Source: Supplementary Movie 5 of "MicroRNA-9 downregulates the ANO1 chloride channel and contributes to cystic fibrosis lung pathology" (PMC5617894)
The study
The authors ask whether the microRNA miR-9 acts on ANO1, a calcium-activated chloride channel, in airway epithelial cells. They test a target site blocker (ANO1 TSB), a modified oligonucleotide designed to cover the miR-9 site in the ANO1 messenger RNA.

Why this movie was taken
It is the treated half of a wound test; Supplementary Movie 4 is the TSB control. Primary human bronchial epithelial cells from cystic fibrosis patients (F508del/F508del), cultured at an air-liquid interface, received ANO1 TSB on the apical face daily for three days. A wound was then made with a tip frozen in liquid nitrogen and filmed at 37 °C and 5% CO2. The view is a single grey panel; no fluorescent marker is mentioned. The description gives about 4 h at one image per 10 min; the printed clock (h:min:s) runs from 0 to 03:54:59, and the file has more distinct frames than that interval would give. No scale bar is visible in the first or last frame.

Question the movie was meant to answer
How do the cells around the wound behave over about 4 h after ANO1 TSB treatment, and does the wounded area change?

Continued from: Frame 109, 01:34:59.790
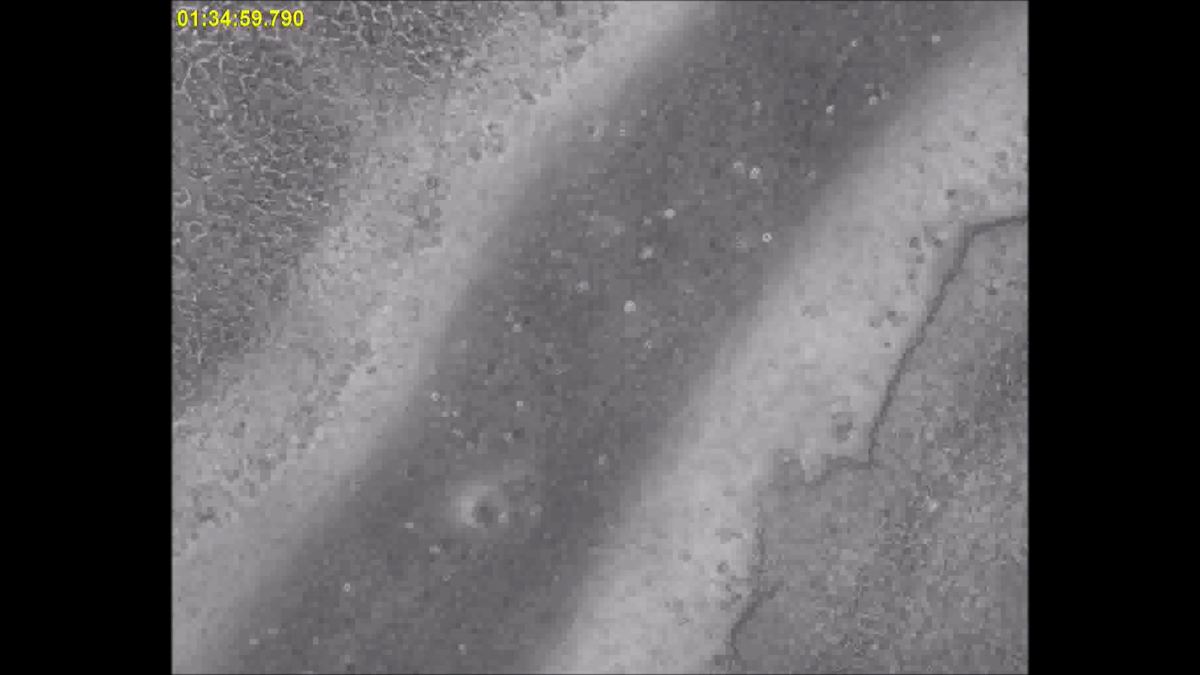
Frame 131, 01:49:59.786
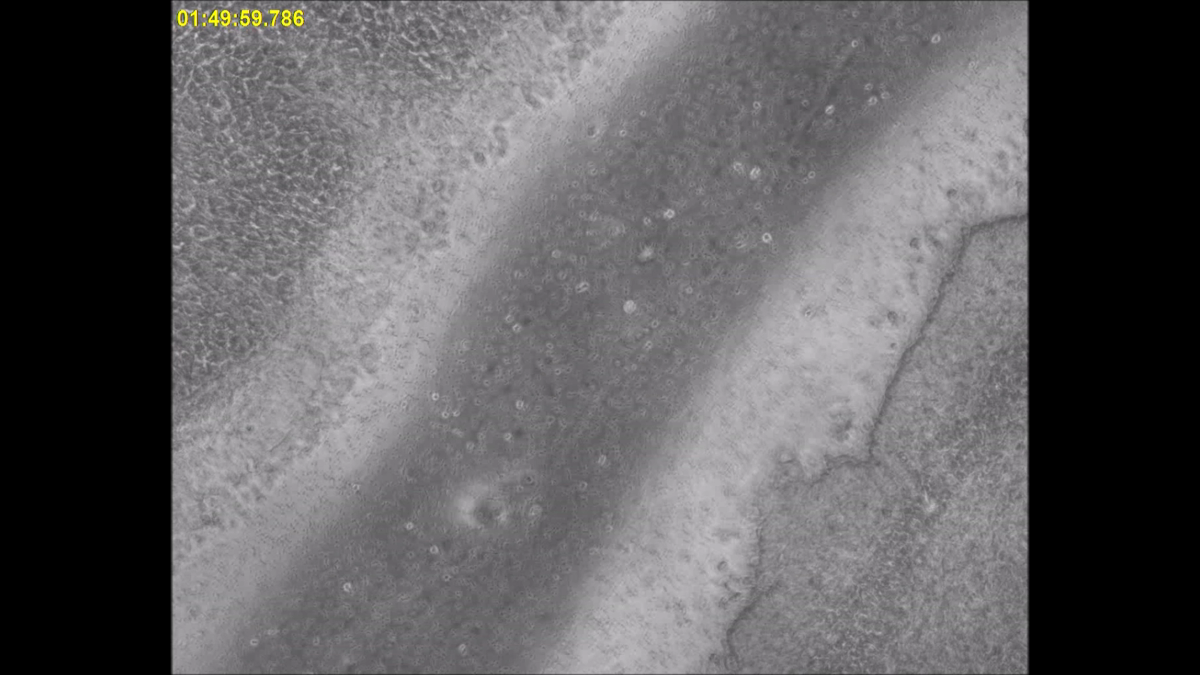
The epithelium keeps creeping into the wound from both sides. On the broken side the rounded margin and the intact sheet behind it gain about 5–6 µm in 15 minutes. The sheet moves as far as the edge, so marginal cells are probably dragging attached neighbours through intact junctions, although the margin stays lobed with no smooth leading edge.

On the sharply bordered side the advance is smaller: about 3 µm at the lowest bulge and between 1 and 2 µm at the notch and upper corners, with the border remaining continuous. The larger floor specks stay fixed. This supports the advance seen at 90 minutes and makes slow elastic spreading less likely. The notch cluster barely moves as the border draws closer, again behaving like debris or dead cells.

The pores reappear as small rings throughout the central strip as image detail returns, so the filter there has not been covered by a thick cell layer. The wound remains mostly open, and a blocker effect cannot be judged without the control.

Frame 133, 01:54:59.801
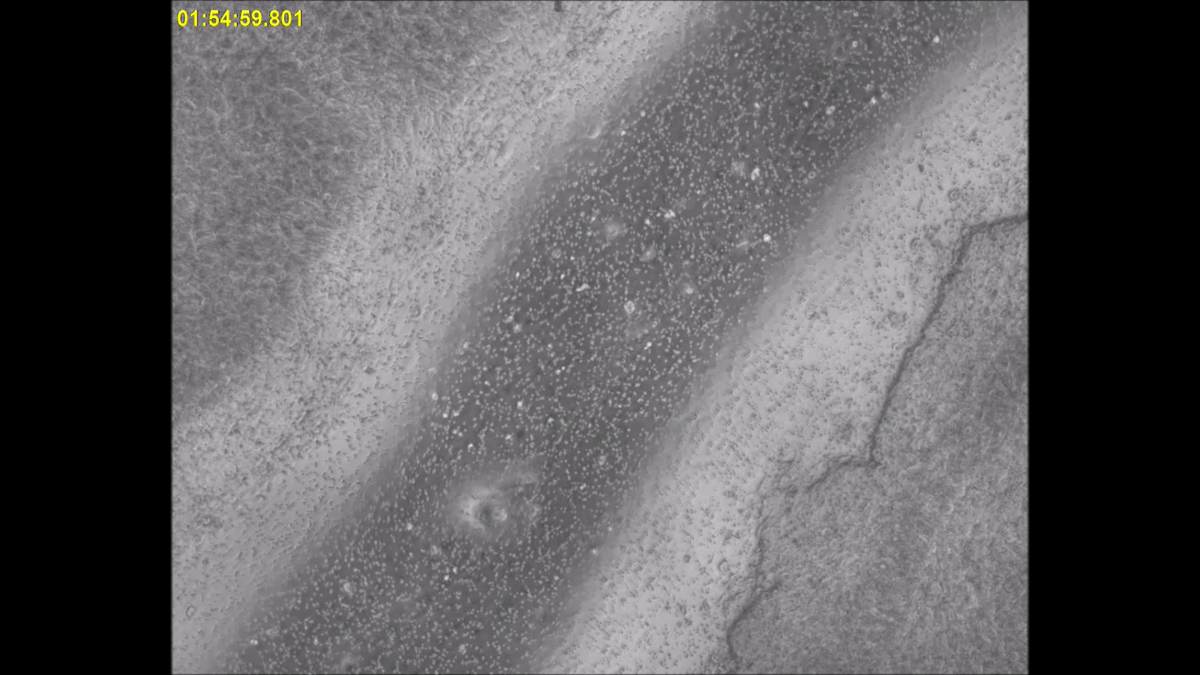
The epithelium shows no secure advance in these five minutes, because a large focus change separates the two views. The lowest bulge of the sharp border gains about 1 µm on the stationary floor specks and the upper corner holds position; on the broken side the same cells can no longer be matched reliably. The earlier advance is neither supported nor refuted.

The useful evidence is about the wound floor. As focus appears to drop toward the filter, pores sharpen across the central strip, and matching pits fill both paler zones, reaching right up to the sharp border. This fits one filter between the tissues that is largely bare on that side, though a very thin cell layer could still transmit the pores.

Across the gap, pits also show among the rounded profiles of the broken margin, so the cells there are probably a thin, spread layer lying over visible filter, rather than a dense leading sheet. The cell outlines behind them fade with focus, not because junctions are lost.

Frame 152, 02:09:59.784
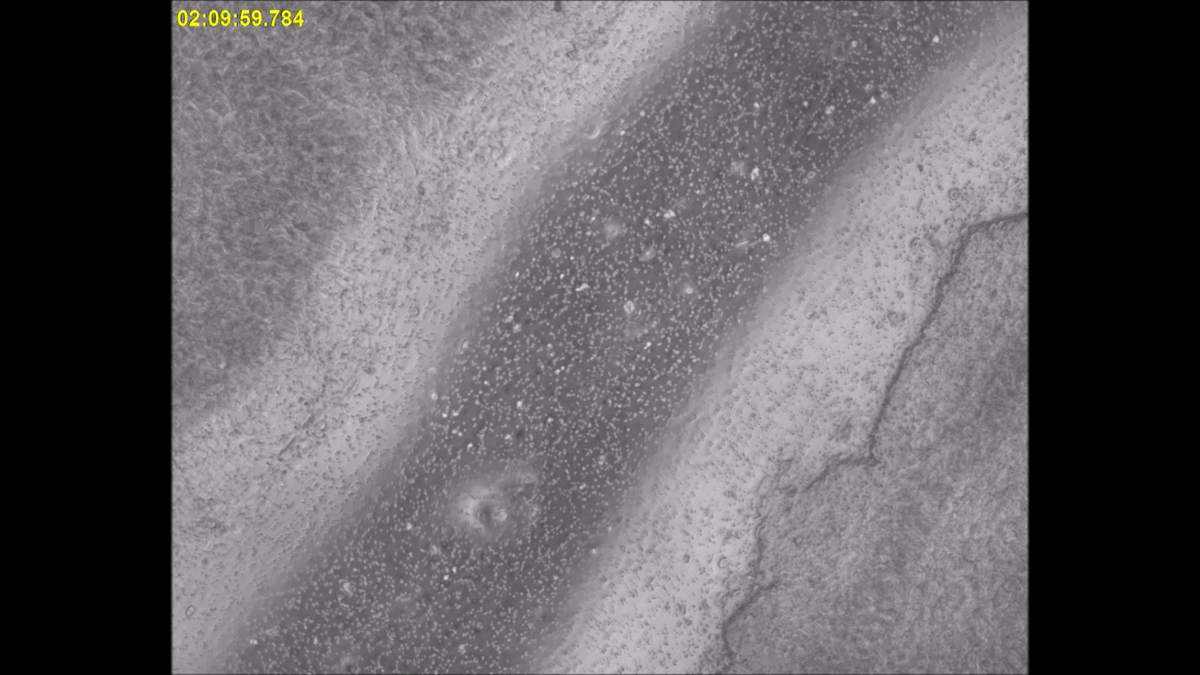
The epithelium behind the broken margin advances another 3–4 µm and reorganises more visibly, while the sharply bordered sheet creeps on unevenly. Among the rounded profiles of the broken margin, scattered short segments gather step by step into a dark, continuous crease running roughly along the wound. Farther along, fine streaks pointing toward the gap become clearer where the dense tissue thins out. Filter pits stay comparably crisp, so focus is a weaker explanation than it was for the line at 70 minutes. The pits stay fixed while the tissue texture above them moves, so a thin layer of cells is probably sliding over the filter here. Surviving cells may be joining into a firmer edge and stretching their neighbours as they pull; a fold in a thin layer carried along by the sheet would look similar.

Opposite, only the lowest bulge gains clearly, about 4 µm on the fixed floor specks; the notch and upper corners gain about 1 µm. Traction is probably local there. The wound remains mostly open.

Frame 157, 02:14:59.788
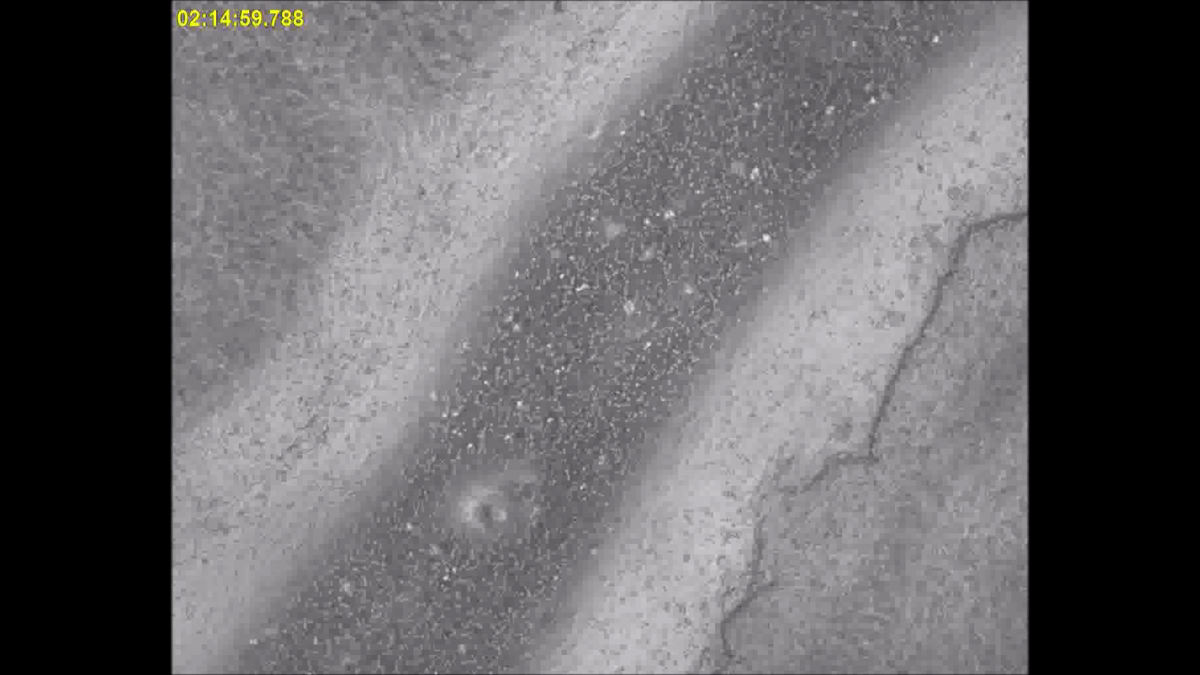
The epithelium creeps on by a very small step in these five minutes. On the broken side the sheet moves about 1–2 µm toward the wound, and the dark crease is carried with it by a similar amount, while the filter pits stay put. On the sharply bordered side the lowest bulge gains just over 1 µm; the notch and upper corners hold within the detection limit.

The shared shift of crease and sheet suggests that the crease belongs to the moving tissue and is not a mark on the filter. It could be a margin where cells are joining or a fold in a thin layer being dragged along. The fine streaks behind it, the pits and the texture of the intact sheet fade together as image detail is lost, so cells there have not visibly relaxed or spread, and the filter has not been newly covered. The wound remains mostly open.

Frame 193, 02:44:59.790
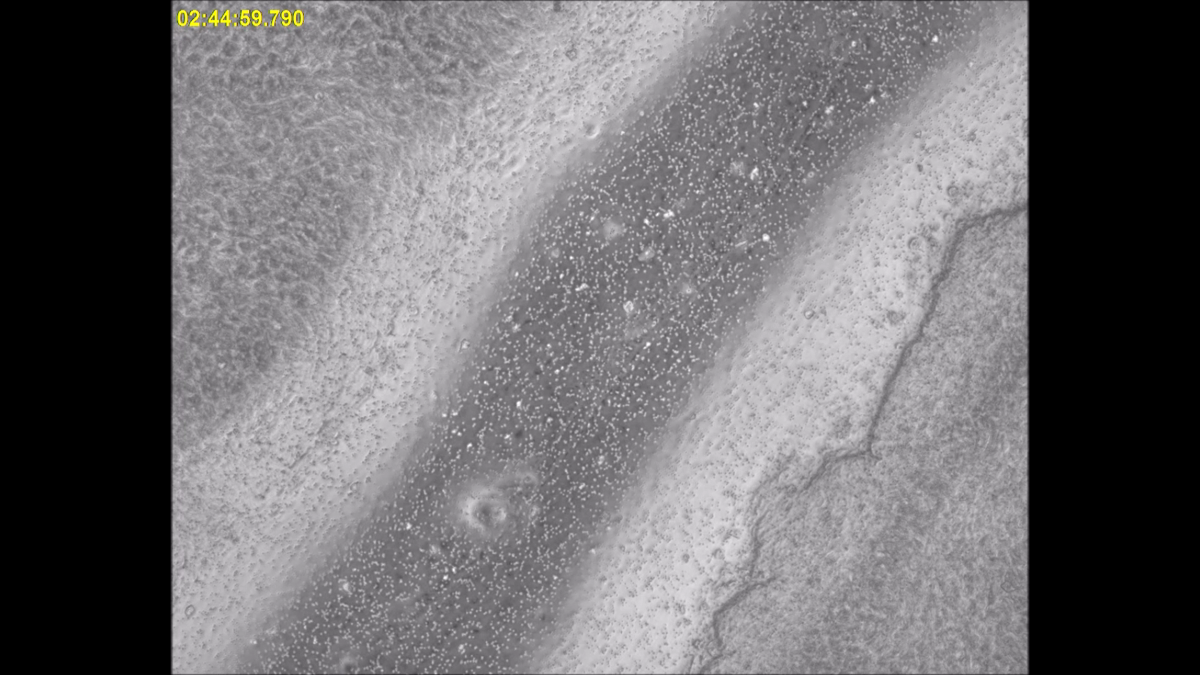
The epithelium creeps into the wound from both sides. On the broken side the intact sheet moves about 8 µm in 30 minutes, and the crease is carried toward the gap by roughly the same distance or slightly more, while the filter pits beneath it stay fixed. The crease is therefore part of a moving layer, not a static fold. Streaks behind it pointing toward the wound reappear as detail recovers and suggest cells stretched in the direction of travel.

On the sharply bordered side the lowest bulge gains about 8 µm on the stationary floor specks, about twice as much as the upper corner, and the notch corner about 3. Rounded profiles on the floor ahead stay put as the border nears them. Continued advance nearly three hours after wounding favours active crawling over a brief elastic recoil: marginal cells are probably pulling on the filter, most strongly near the bulge, while junctions tow their neighbours. A rippled fringe along the lower edge could be flattening cells, though returning image detail helps reveal it. The wound remains mostly open.

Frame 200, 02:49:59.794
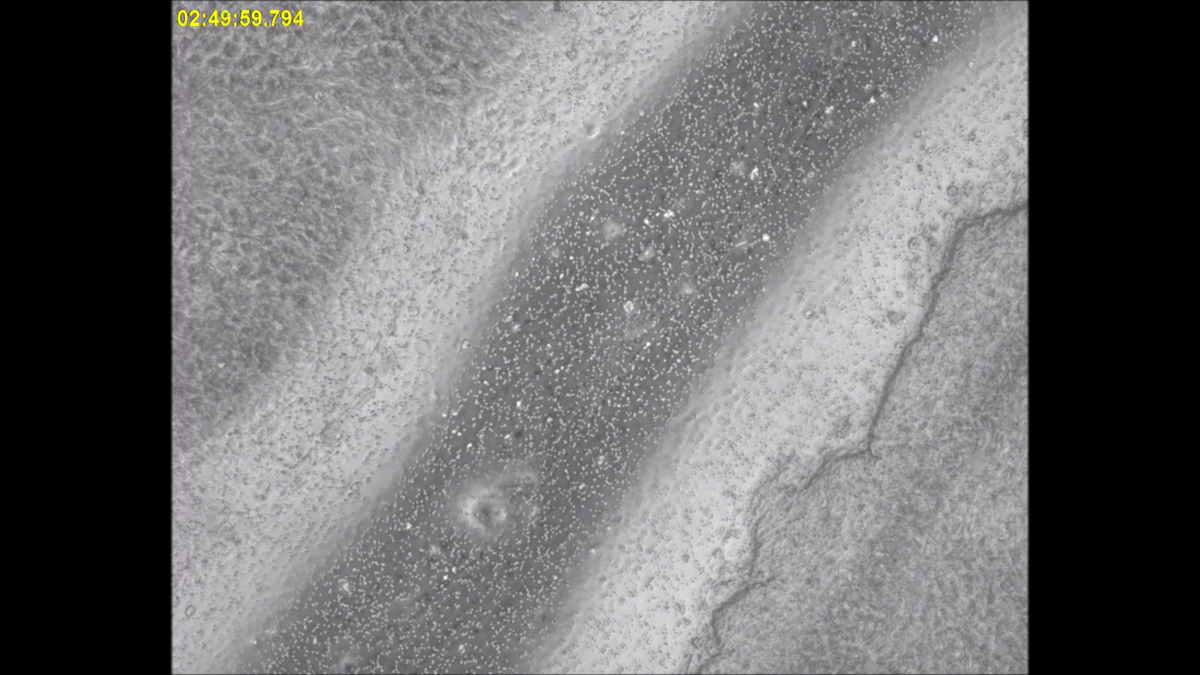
The epithelium makes only a very small advance in these five minutes. The sheet behind the broken margin and the lowest bulge of the sharp border each gain about 1 µm against stationary filter pits, barely above the detection limit, while the upper and notch corners hold. The direction is the same as before, so this is slow creep and not a stop.

The rippled fringe at the bulge persists, so it is probably a real structure and not just returning image detail. Its fine ridges run back from the edge into the sheet, as if marginal cells pulling on the filter were putting the tissue behind them under tension. That would fit this segment having gained the most ground on this side, but wrinkles left when the sheet tore could look similar, and the ridges have not lengthened.

Across the gap, slight softening of the intact sheet's texture reflects lost image detail, not cell spreading. Pits still reach close to the sharp border, so no thick cell layer has covered the floor there, and the wound remains mostly open.

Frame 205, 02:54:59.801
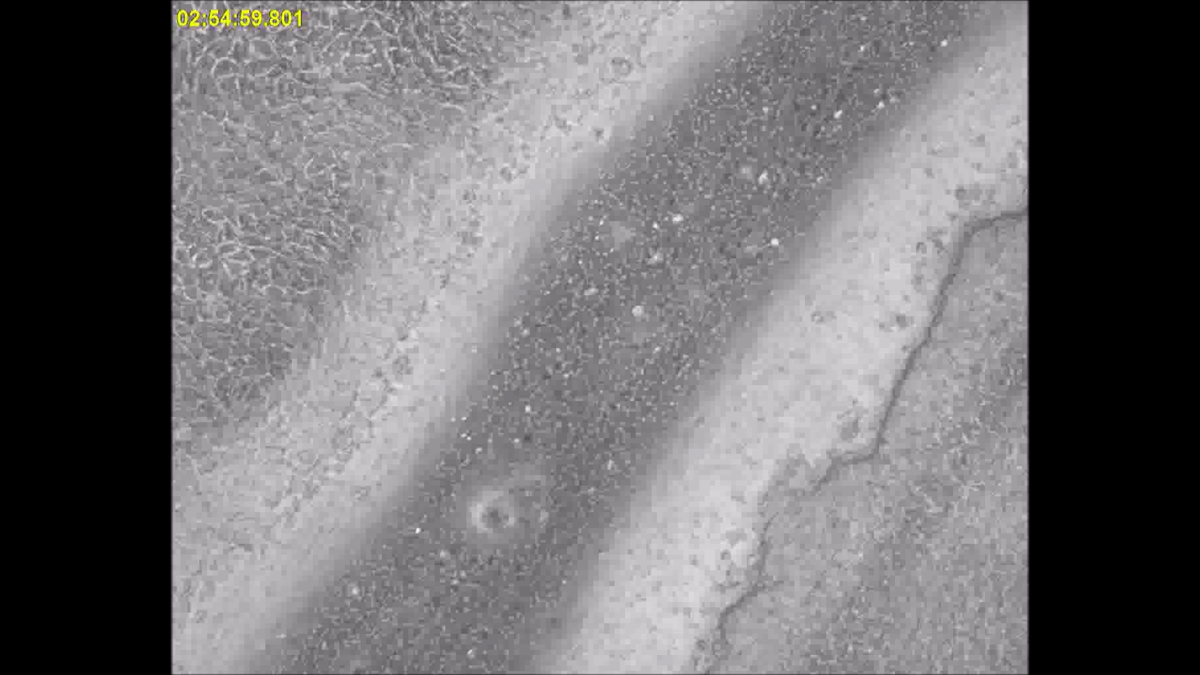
The epithelium advances slightly while the stage drifts. Once the drift of the specks and ringed structure on the wound floor is allowed for, the sheet behind the broken margin and the lowest bulge of the sharp border each gain about 2 µm; the upper corner and notch gain about 1 µm. A focus change makes these steps less certain, but they run in the same direction as the earlier creep.

Focus seems to rise off the filter: pits soften while cell outlines in the intact sheet sharpen, so junctions there have not just formed. At this level, the broken margin shows a jagged row of lobed profiles running along the wound, with a smoother floor beyond. Allowing for drift, parts of the row match the crease that has been moving with the sheet. The crease therefore now looks more like the ragged front of a thin layer still attached to the sheet than a simple fold; its continued movement suggests that at least some of its cells are alive.

The rounded cluster in the notch also reappears, probably debris or dead cells sitting above the filter. The wound remains mostly open.

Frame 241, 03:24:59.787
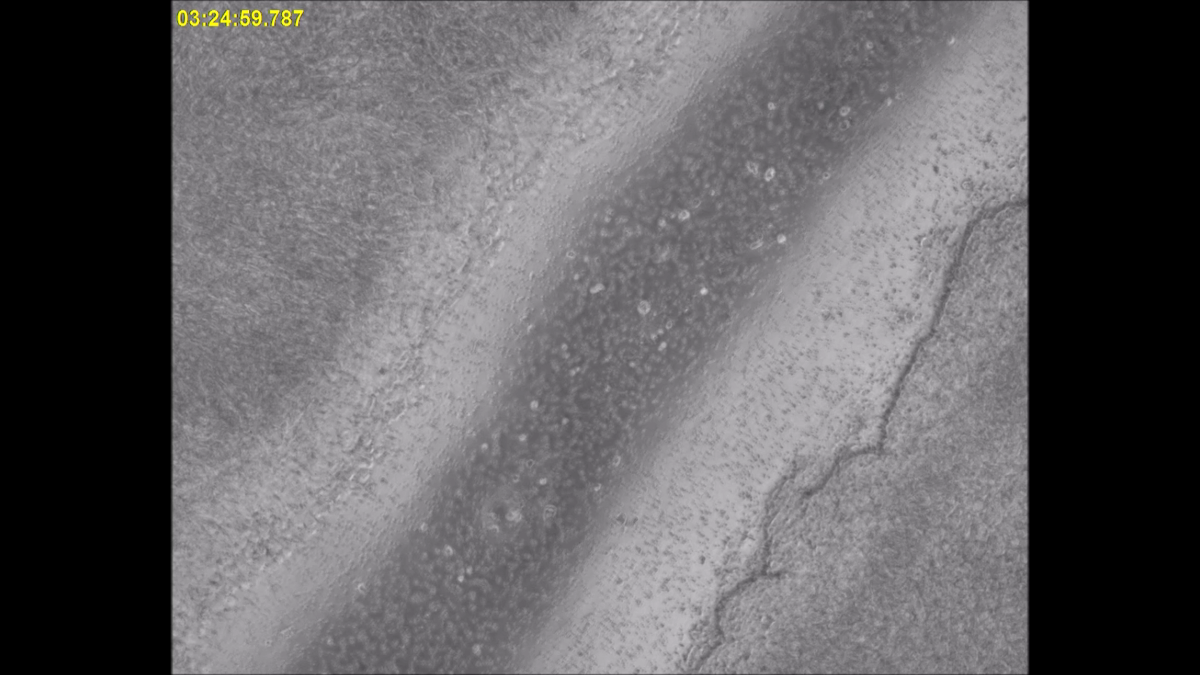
The epithelium on the broken side makes its largest gain so far. Once the drift of the whole field is allowed for, the intact sheet moves about 11–17 µm toward the gap in 30 minutes, clearly more than the 8 µm or so of the half hour before 02:45, and its rounded margin travels with it as a fuller band. Focus changes which parts of that lobed layer are visible, but not the shared displacement of sheet and edge. This late speeding-up favours cells actively pulling on the filter over any passive recoil.

The sharply bordered sheet also advances, unevenly: about 12 µm at the lowest bulge and 3–4 µm at the notch and upper corners. Marginal cells probably pull hardest at the bulge. A short crease runs back into the sheet there, but the lower border segment has ended inside the sheet in this way since wounding, so it is more likely a step left by tearing than a new wrinkle. A textured patch now shows just ahead of the upper border, perhaps flattened cells.

The intact cells' outlines fade and floor dots broaden into dim discs through focus, so neither junction loss nor cell cover is implied. The wound remains mostly open.

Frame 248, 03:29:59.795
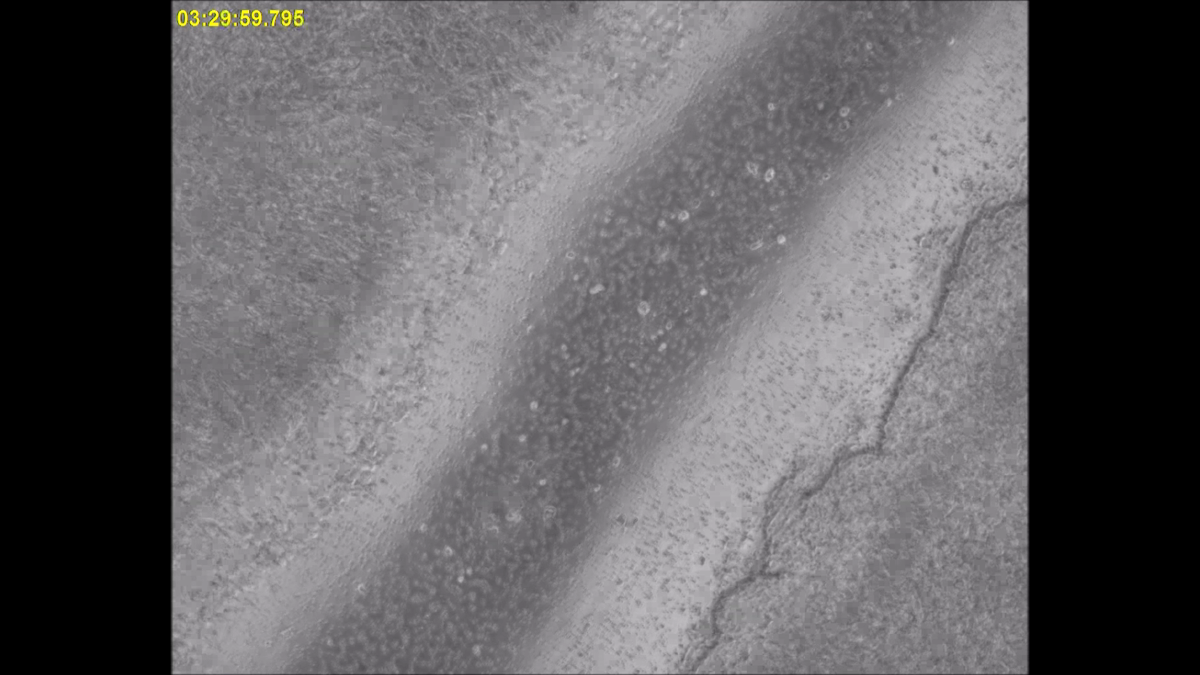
The epithelium continues to creep into the wound by small steps. On the broken side the sheet and its rounded margin gain about 2–3 µm in five minutes. A dark spot among the rounded profiles does not move, but it stays in register with the filter floor, so it marks a fixed point past which the tissue travels, not a stalled margin. Some profiles and the continuous line beside them become patchy as the neighbouring sheet also loses fine detail, so this is poor evidence of cells detaching or spreading.

On the sharply bordered side the lowest bulge gains about 2 µm, in the same direction as its earlier gains, while the upper corner and notch corner gain less than 1 µm against the stationary floor specks. The short crease and fine ridges beside the bulge persist without lengthening, so any pull by marginal cells there has not visibly wrinkled the sheet further.

Pits still reach close to the sharp border, so the wound remains mostly open after three and a half hours.

